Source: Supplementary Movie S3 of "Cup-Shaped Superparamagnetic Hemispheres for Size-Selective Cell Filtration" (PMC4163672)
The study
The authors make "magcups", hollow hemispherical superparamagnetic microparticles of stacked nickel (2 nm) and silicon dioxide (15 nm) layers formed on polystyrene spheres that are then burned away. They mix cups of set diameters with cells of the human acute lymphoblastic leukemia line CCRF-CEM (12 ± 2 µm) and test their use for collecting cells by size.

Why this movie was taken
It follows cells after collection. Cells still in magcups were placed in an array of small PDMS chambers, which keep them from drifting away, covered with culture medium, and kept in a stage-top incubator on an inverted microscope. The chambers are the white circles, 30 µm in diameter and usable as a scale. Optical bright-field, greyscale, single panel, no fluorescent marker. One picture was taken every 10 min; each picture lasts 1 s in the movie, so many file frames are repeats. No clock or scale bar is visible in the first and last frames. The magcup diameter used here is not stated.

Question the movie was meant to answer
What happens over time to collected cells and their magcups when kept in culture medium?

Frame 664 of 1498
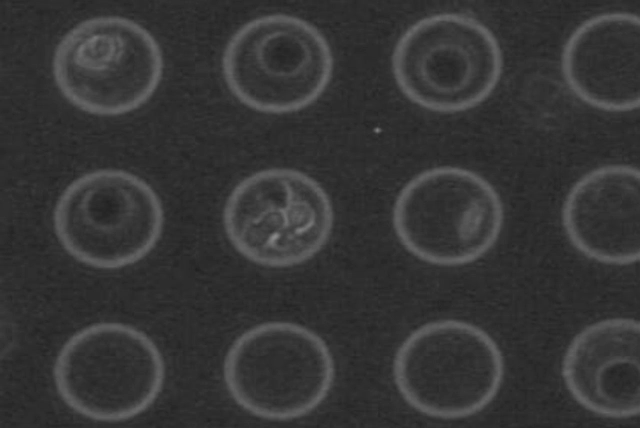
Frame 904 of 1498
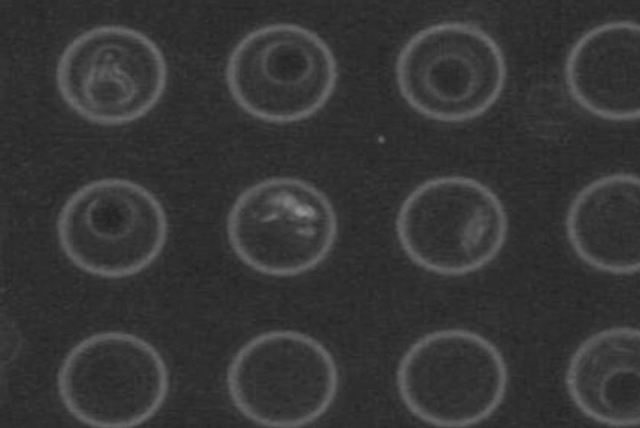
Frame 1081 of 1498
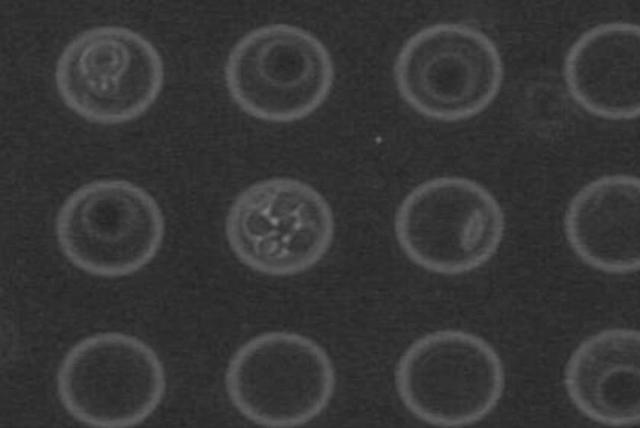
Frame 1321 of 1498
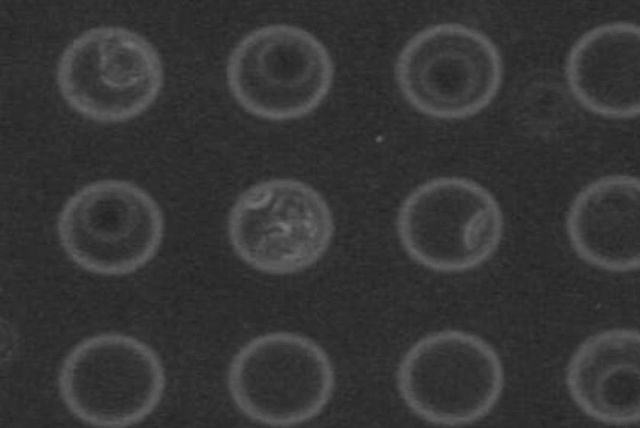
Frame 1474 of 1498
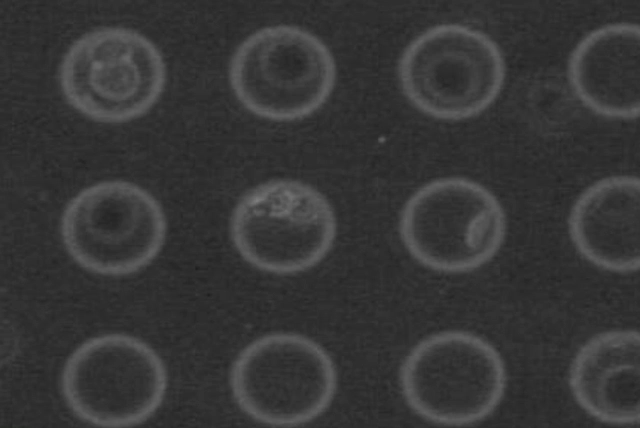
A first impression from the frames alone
The stationary line and the later crescent may be one object, possibly the magcup, moved by the cell. Seen: a sharp curved line stands in one place from about frame 632 to 842. It is lost when the cell material masses over that side (884-1011). A crescent is clear by frame 1137, about 8-9 µm away along the wall, and holds still to 1431. I never see both clearly in one picture. During the massed phase the material reaches from the first site toward the second (968, 1011). Inference: one rigid object may have been covered, dragged or turned, then released. The notes treat line and crescent as two candidate cups; a single transported cup would mean the leukemia cell handles its cup rather than simply leaving it. Alternatives are two separate objects, a membrane fold, or a cell fragment.

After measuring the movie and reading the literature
A leukemia cell's empty cup possibly pushed aside
In one chamber, the curved edge that probably marked the cup a leukemia cell had left disappeared under the moving cells and a similar edge appeared about 9 micrometres away, which could be the same cup pushed aside or a separate fragment, because no picture shows the move itself.

This is one event in one chamber, and the test that would settle it cannot be run: the pictures between the two states are obscured and nothing is labelled.

A CCRF-CEM cell starts in a magcup. The paper says it escaped at 80 min and divided at 120 min, and prints this chamber up to 170 min. What became of the cup is not reported.

After collapsing repeats to 50 pictures and registering them, a curved line stands out in 7 of 7 pictures at frames 631-811, well above most clutter (random paths score as high in 3% of trials). Weaker arcs lie at the same place from frame 241, beside a dark disc next to the escaped cell, but are too faint to count alone. The line wobbles by about 1 µm, so it is not strictly stationary. A cup the size of its neighbours (radius 7.3-7.5 µm) with its rim there would centre close to where the cell first sat. I infer that the line is probably the vacated cup's rim (about 65%). Against this, the disc is not as dark as quiet cups and its early arc is tighter.

From frame 871 to 1081 cells crowd that side. From frame 1111 a crescent lies about 9 µm away against the wall, in 11 of 11 pictures to frame 1411. The line's path then scores almost nothing in those 11, and its site is plainly clear in three of them. While the line was strong the crescent path scored 0-4 in 9 of 9, though that site was hazy. Both permanently present is therefore unlikely. Drift is excluded: 4 of 4 static controls shift by 0.4 µm at most.

Whether line and crescent are one object is open. Lengths agree (about 7.3 against 7.5-9.0 µm), but the crescent's radius is about 5.8 µm against 7.3-11.5 µm for the line. The paper's electron micrographs show folded cups, which would allow a changed outline, and loose fragments, which would supply a second object. A single cup shoved aside is the best single reading at about 45%; a separate fragment or remnant follows at 30%.

What moved it is untested; 'handling' by the cell goes beyond the data. The other movies have no cells and the second active chamber is unreadable. Crawling amoebae moving inert particles is known (PMC6364505). Labelled cups with z-stacks and faster imaging would decide it.

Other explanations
1. Two objects, about 30%: the line (cup or part of it) is moved or hidden, and the crescent is a separate cup fragment, dead-cell remnant or bleb. For: curvature mismatch, crescent smaller than a full 15-µm cup on its side; loose fragments are visible among cups in the paper's Fig. 1b. Against: no crescent in 9 of 9 pictures p20-p28, though the site was hazy.
2. The line is a cell fold, tether or cell-cell boundary, about 20%. For: in p22-p28 it runs into a bright junction between cells; disc not as dark as quiet cups. Against: it keeps its place to about 1 µm in p21-p27 while cells rearrange.
3. Both objects always present and hidden in turn, about 4%. Against: the old line site is clear and empty in p38, p41, p45.
4. Drift, registration or repeated frames, about 1%. Against: 4 of 4 static controls shift at most 0.4 µm.

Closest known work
PMC6364505 (opened, keyword passages) is nearest: Dictyostelium cells pick up and move microparticles, singly or collectively, including ones several times their own size. Same: crawling cells displace inert microparticles. Differs: amoeba, adhesive transport of beads. Left as new, if the reading holds: one instance of a cup displaced by leukemia cells after the cell had left it. PMC4163672 (opened; source): same chamber, escape and division only. PMC13248798 and PMC6650390 (not opened, abstract openings only): cells gathering microgels; NK cells migrating in microwells. Seven searches found nothing closer; they cover only openly licensed titles and abstracts.

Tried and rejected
Template correlation for the line scored 0.5-0.8 in many cluttered pictures and was replaced by ridge prominence. A random-path null then showed that single scores near 11 are not specific (18% for the line path in p21-p28), so p28, p33, p35 and the early ridge are not relied on. Tracing an object through p29-p36: streaks in p30, p32, p33 and a C-shaped rim in p31 may be the cup or cell edges. Darkness of the old disc after p37 is not a valid test because the measured box touches the crescent's tip. Static remnant in the upper-left chamber: no clear cup. Size of the row 2 column 3 object merged with the wall and was not used. Ellipse fits to the active wall were unstable in late pictures.

